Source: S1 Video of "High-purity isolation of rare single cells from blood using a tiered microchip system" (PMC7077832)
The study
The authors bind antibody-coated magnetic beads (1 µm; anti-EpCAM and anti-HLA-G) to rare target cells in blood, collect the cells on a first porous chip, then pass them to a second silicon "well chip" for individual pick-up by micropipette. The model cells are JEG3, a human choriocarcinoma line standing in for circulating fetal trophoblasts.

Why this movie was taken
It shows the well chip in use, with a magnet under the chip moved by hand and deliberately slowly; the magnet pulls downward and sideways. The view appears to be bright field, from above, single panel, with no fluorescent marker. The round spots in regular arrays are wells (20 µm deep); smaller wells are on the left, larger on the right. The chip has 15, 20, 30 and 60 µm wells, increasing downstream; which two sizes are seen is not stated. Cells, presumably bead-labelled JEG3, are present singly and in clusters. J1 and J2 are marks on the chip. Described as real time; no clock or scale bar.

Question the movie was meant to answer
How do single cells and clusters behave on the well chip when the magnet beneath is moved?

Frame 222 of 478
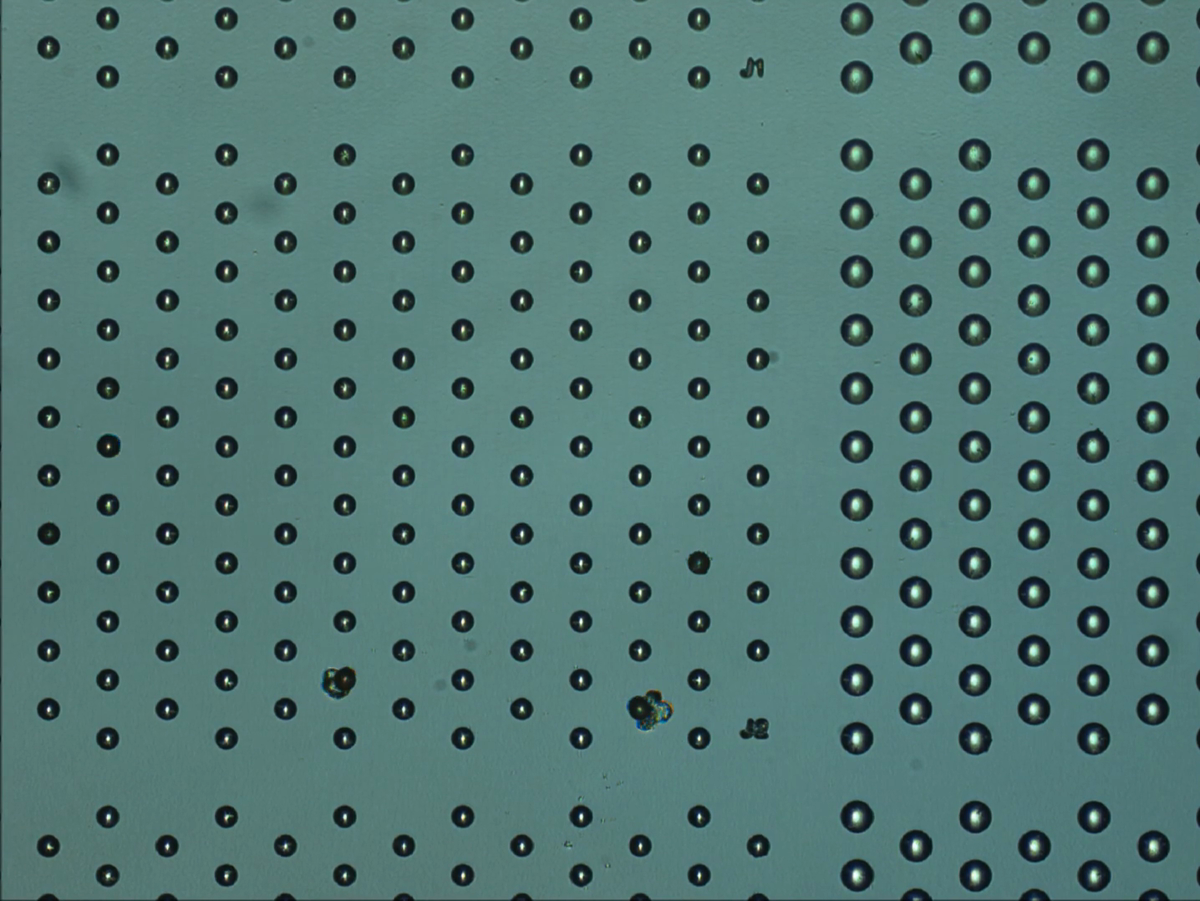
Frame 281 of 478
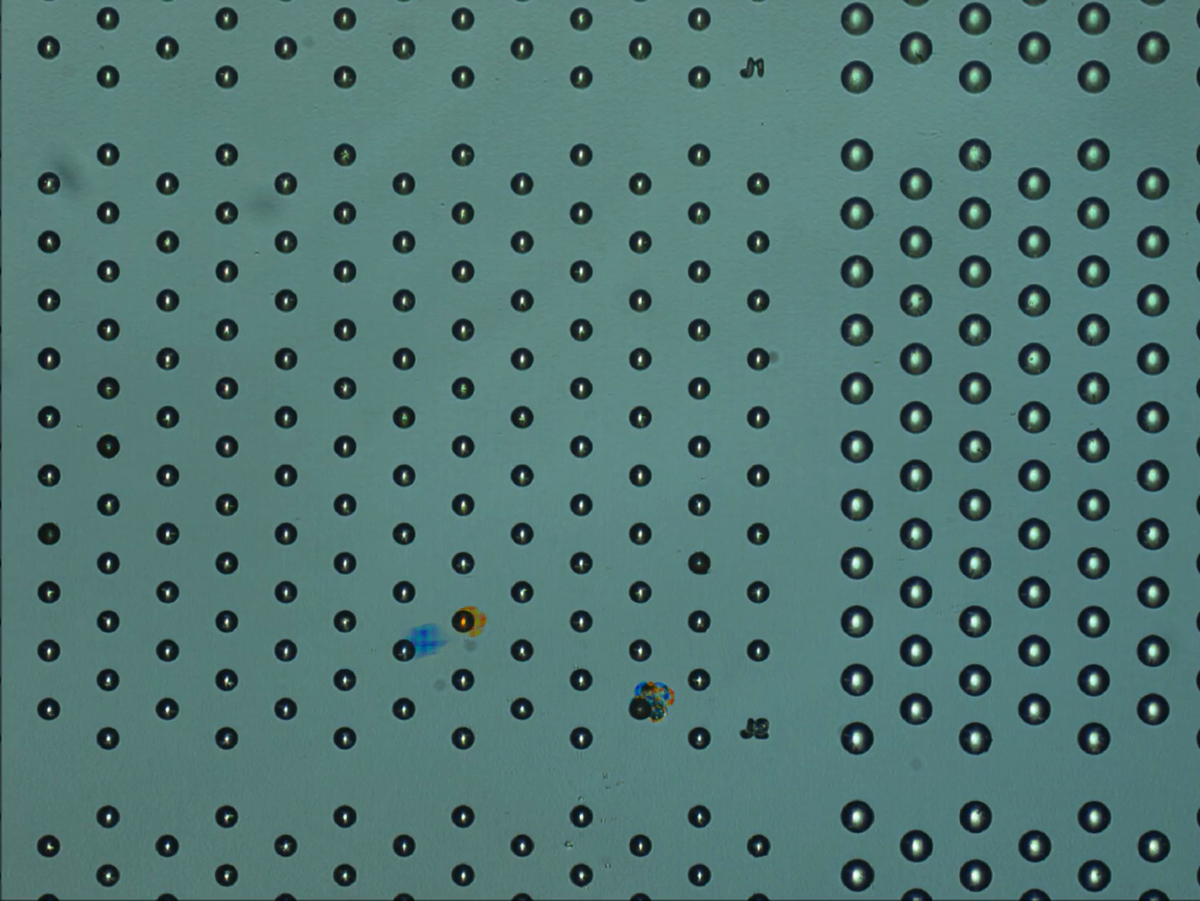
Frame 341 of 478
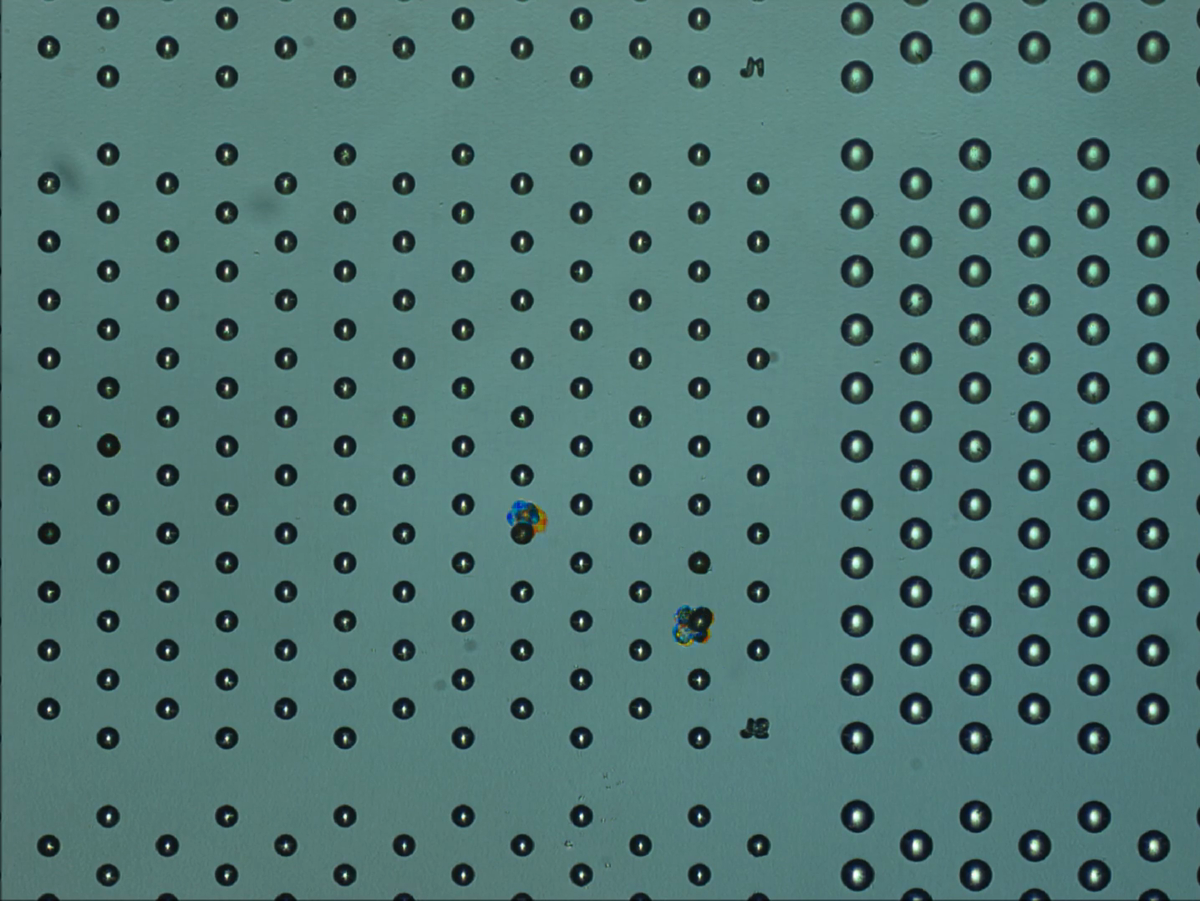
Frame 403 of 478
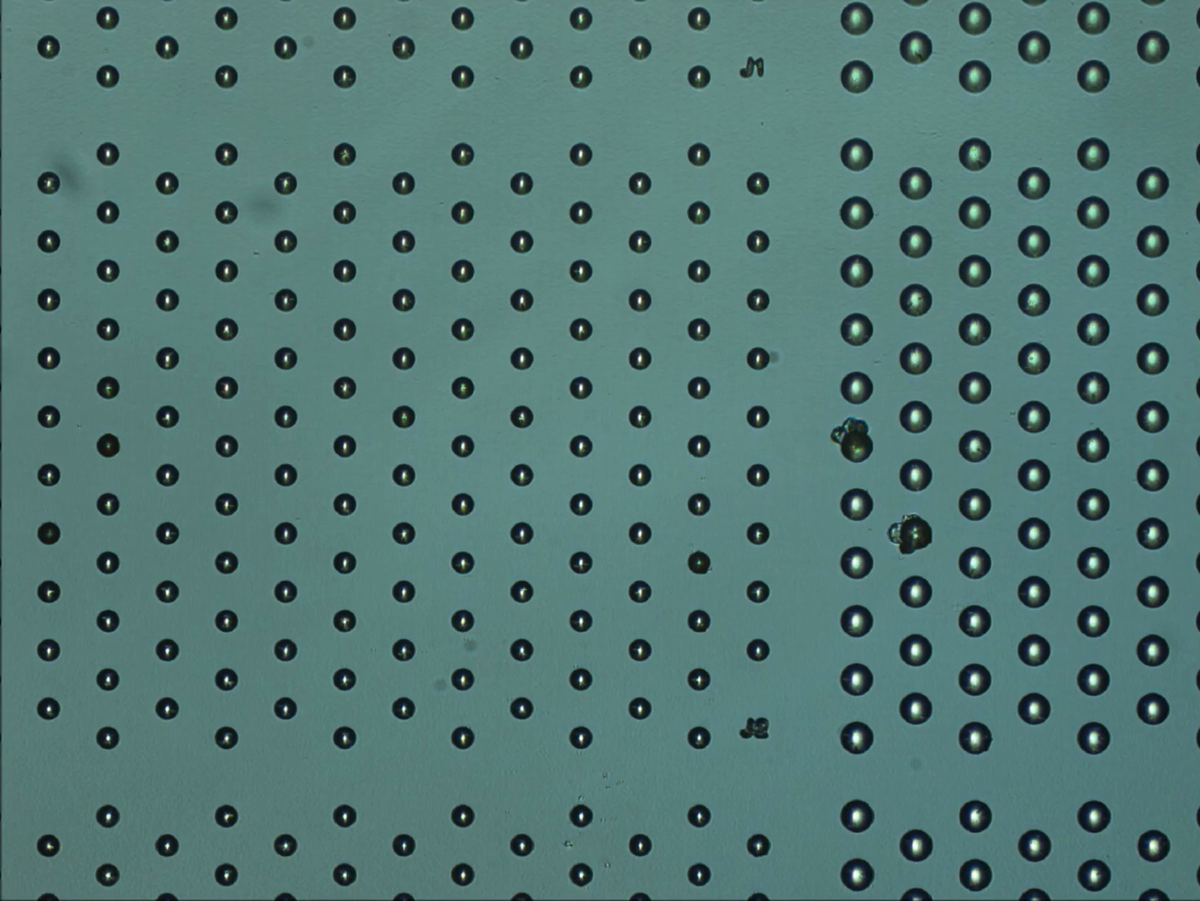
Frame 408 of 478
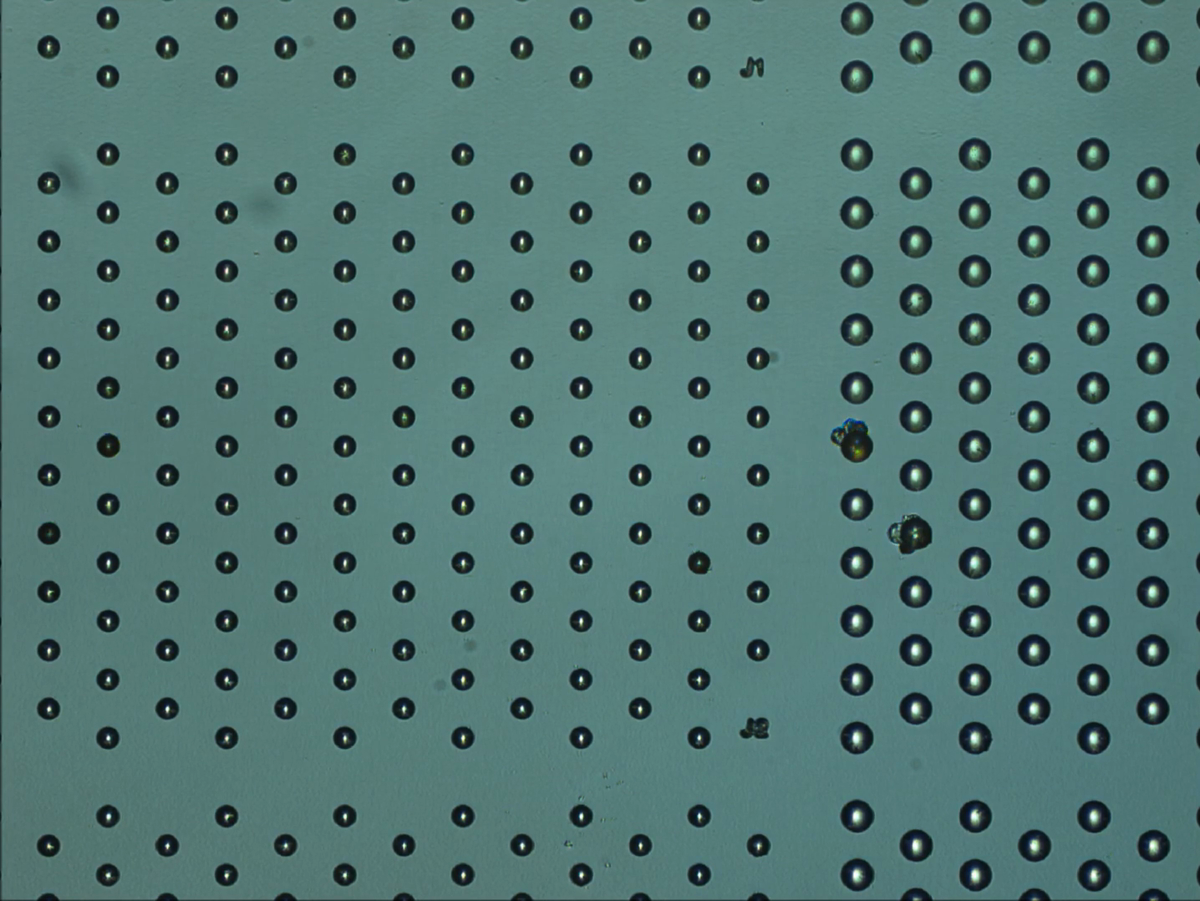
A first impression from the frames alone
Clusters pivot-walk: exposed cells swing around the seated cell before each escape. After a catch, the exposed cells often lie on the side the cluster came from (both clusters at frame 189, the J2 cluster at 336). They then shift around the rim, and the next sampled frames show release: the farther cluster at 256 to 269 and 341 to 350, and the J2 cluster at 309 to 323. This looks like end-over-end walking, in which the seated part is a hinge and the outside cells are the lever. If so, release would depend on lever length and hinge angle as well as on pull strength. That could explain why singles, which have no lever, stay down. The notes describe swings and leverage but do not propose a repeated swing-then-release rule.

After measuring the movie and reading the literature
Clumped cells swing on wells following a magnet
In one movie, two clumps of magnetically tagged cells caught on small wells swung around them in step with each other, probably following the hand-held magnet, but the swing angle did not by itself decide when a clump got loose.

When a clump of magnetically labelled cells meets a well too small for it, one cell lodges and the rest stay outside. The first reader proposed that the outside cells swing round the lodged cell and lever the clump out, well after well.

The needed experiment, a controlled magnet path with clumps of different sizes, cannot be run here. The magnet is out of view, and the only other movie shows pipette retrieval. What follows concerns two clusters in one movie.

The movie renews only about every ninth frame, but red and blue are successive exposures, which doubles the time resolution. The swinging is real in both clusters: J2's exposed cells moved about 120 degrees around one well, with reversals.

The swing follows the other cluster's movement, used as a stand-in for the pull, in 37 of 40 steps across five wells. The test was devised on one well (19 of 21) and then checked on four other well stays (18 of 19). Dropping the movement threshold lowers this to 43 of 48, with misses when a cluster is settling, and the steps are not independent. When both clusters are held, with arms on different sides, they turn oppositely in nine steps and alike in two, as arms drawn one way should. A magnetic weathervane fits best; the magnetic cause is inferred.

The proposed release rule is not supported. Eight releases span -75 to +47 degrees from the travel direction. All are forward, but a departing cluster necessarily leads with its exposed part. J2's arm was within 52 degrees of the other cluster's movement in nine steps and only the last led to release; at frame 278 it was within four degrees. One exit favours pivoting: after its well looks empty, the farther cluster turns about 75 degrees on the rim before leaving.

End-over-end walking is neither shown nor excluded. Between wells the silhouettes persist, suggesting sliding, but they turn in plane by 25 to 45 degrees, and vertical flips cannot be seen from above.

The paper explains sorting by fit, and states that a pair with one cell inside a well does not move with the magnet. Anchoring by a seated cell is therefore known. Swinging is not described in the text or in Figs 1-5 and 9. The nearest outside result is torque displacing protruding magnetic particles. What is left is a modest mechanical detail: larger clumps swing on a temporary hold and then leave. Lever length, and why singles stay, remain untested.

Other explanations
Swing then release at a set hinge angle, about 8%. For: 8 of 8 releases forward; a rigid pivot at 259-269. Against: 52° spread; 8 of 9 aligned steps without release; at two wells (521,533 and 698,679) the exposed cells were already forward at catch, although they did swing afterwards.

End-over-end walking, about 7%. For: clusters do turn in plane while off wells: J2 by 30° over 40 px (131-168), the farther cluster by 25° and then 45° in the other sense over about 70 px each (269-287, blurred images). Against: silhouettes are kept over these moves (r 0.88-0.95), suggesting sliding. Vertical flips at a well, or a change of seated cell, cannot be seen from above. Untested.

Compass-like magnetic torque, about 4%. For: beads can align in a turning field, and free clusters turn somewhat. Against: the held clusters turn oppositely in 9 of 11 steps where both turned.

Artefact, about 1%. Colour ghosts and repeated frames are real, but swings persist within single channels.

Singles staying down needs no lever: cells of mean 15 µm fit in 20 µm deep wells. A lever effect was not tested.

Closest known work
PMC7077832 (source, opened, whole text): nearest. Same cells and chip; says a pair anchored by one fitting cell does not move with the magnet, and larger clusters slide on. Left as new: the outside cells swing about the hold, and clusters of three or more are held for a while and then leave.

PMC12735102 (opened at passages): magnetic particles over silicon microwells; where well depth is below particle diameter, particles are displaced by shear and torque during sweeping. Same idea for protruding objects; differs in bare beads, a wet glass slide, no hinging clusters.

PMC5446400 (opened at passages): tumour-cell clusters rotate at asymmetric pillars and are sorted by asymmetry; flow, no wells or magnet.

PMC6187462, PMC6523834 (not opened; abstracts): magnetic robots tumbling over surfaces in rotating fields.

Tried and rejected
Constant release angle (52° spread, 8 releases); alignment as sufficient (8 of 9 aligned steps without release); trailing at catch as universal (4 of 7); common compass rotation (9 opposite, 2 alike). My earlier statement that free clusters hardly turn was too wide: cumulative turns reach 30-45°. My earlier statement that the pull at 278 was the strongest so far was wrong: 52.7 px against 54.9 px in the step before. Plain displacement correlation was weak (0.39); the torque-sign test was devised after it and then checked on four other well stays. Registration of J2 from 305 to 314 matched poorly (r 0.67) and is not used. Automatic segmentation failed in early frames owing to a stage or focus shift; frames before 58 dropped.

